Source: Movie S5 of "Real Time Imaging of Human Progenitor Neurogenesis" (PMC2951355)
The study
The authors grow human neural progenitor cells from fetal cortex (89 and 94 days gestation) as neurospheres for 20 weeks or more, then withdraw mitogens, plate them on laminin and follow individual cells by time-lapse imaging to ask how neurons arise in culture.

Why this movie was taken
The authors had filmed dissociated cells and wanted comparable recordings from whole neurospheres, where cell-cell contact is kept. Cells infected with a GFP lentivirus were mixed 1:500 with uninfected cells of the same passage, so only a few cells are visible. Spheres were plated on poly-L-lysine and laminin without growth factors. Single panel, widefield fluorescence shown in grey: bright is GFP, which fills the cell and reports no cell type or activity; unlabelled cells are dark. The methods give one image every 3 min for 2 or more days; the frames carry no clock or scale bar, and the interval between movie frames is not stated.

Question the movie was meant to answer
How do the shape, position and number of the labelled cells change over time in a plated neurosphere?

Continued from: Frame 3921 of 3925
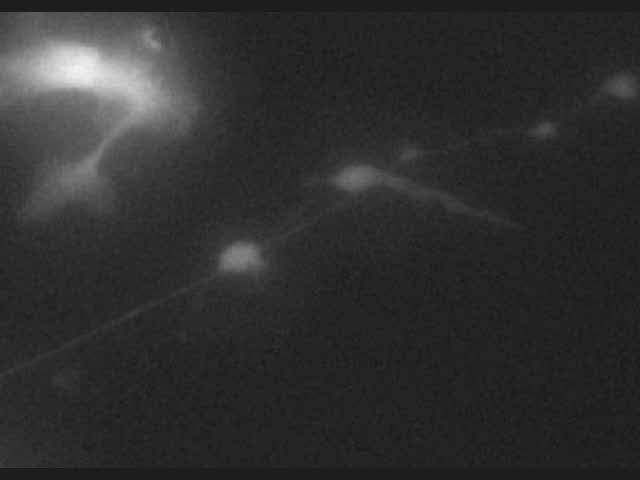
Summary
After mitogen withdrawal and plating on laminin, human cortical progenitors explore, migrate and sometimes divide, while adhesion and cytoskeletal forces probably decide which processes persist. Times are movie frames; elapsed time is unknown. Frame 1 matches frame 3921, so it is a late frame shown as a preview: its two compact cells are the final daughters, and the chronological story starts near frame 9.

By frame 289, a radial glial cell is moving its body along a long process. It then withdraws that process from view, rounds (by 505) and splits (by 533). By frame 681 the outer daughter has grown an outward process; it leaves view by frame 1177. The inner daughter becomes multipolar by frame 921, then samples and reverses direction repeatedly. It is a smooth ball at 3781–3809 and splits near 3816 into two similar daughters, which the authors call neuroblasts. Neighbouring cells repolarize, anchor branches and pull their bodies into selected processes (frames 2457–3921).

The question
The movie answers this clearly for one lineage and partly for the sphere. In shape, the radial glial cell goes from a spindle to a ball (289–569). Its inner daughter is mostly multipolar, briefly bipolar, then round before division (921–3921). In position, the radial glial cell moves outward, then recoils before dividing (289–569); the outer daughter moves mainly outward, while the inner daughter wanders in both directions (1177–3585). In number, one founder gives two cells by 569, and the inner branch gives two more by 3921. That makes three descendants, if the unseen outer daughter survived undivided. Cells crossing the field edge prevent a total count, and GFP cannot confirm fate.

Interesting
1. The radial glial cell recoils sphereward, loses sight of its leading process and rounds, and its outer daughter then sends out a process behind an advancing tip (491–589). Human radial glia usually keep their fibre through mitosis, while neuroepithelial cells retract and regrow it (PMC5290330); in the authors' Movie S4 a dividing cell's process stays visible as a beaded thread. This cell may regrow rather than inherit its process. The disappearance is certain; true retraction is likely, since a thread too faint to see remains possible. Test: film more divisions with a membrane reporter and cut any residual thread.

2. A neighbour's growth cone reaches the inner daughter and passes it before its mitosis (3361–3753). This could be a division-promoting contact or coincidence; confidence is low. Test: laser-cut arriving processes, block Notch or adhesion signalling, and compare division timing with a cell-cycle reporter.

3. The bright cell leaves branch points anchored while its body moves away, then returns by another route (2841–3753). Old contacts may serve as reusable anchors. I am confident of the pattern, moderately of nucleokinesis, and unsure of reuse. Test: image nuclei and paxillin, and cut anchored branches.

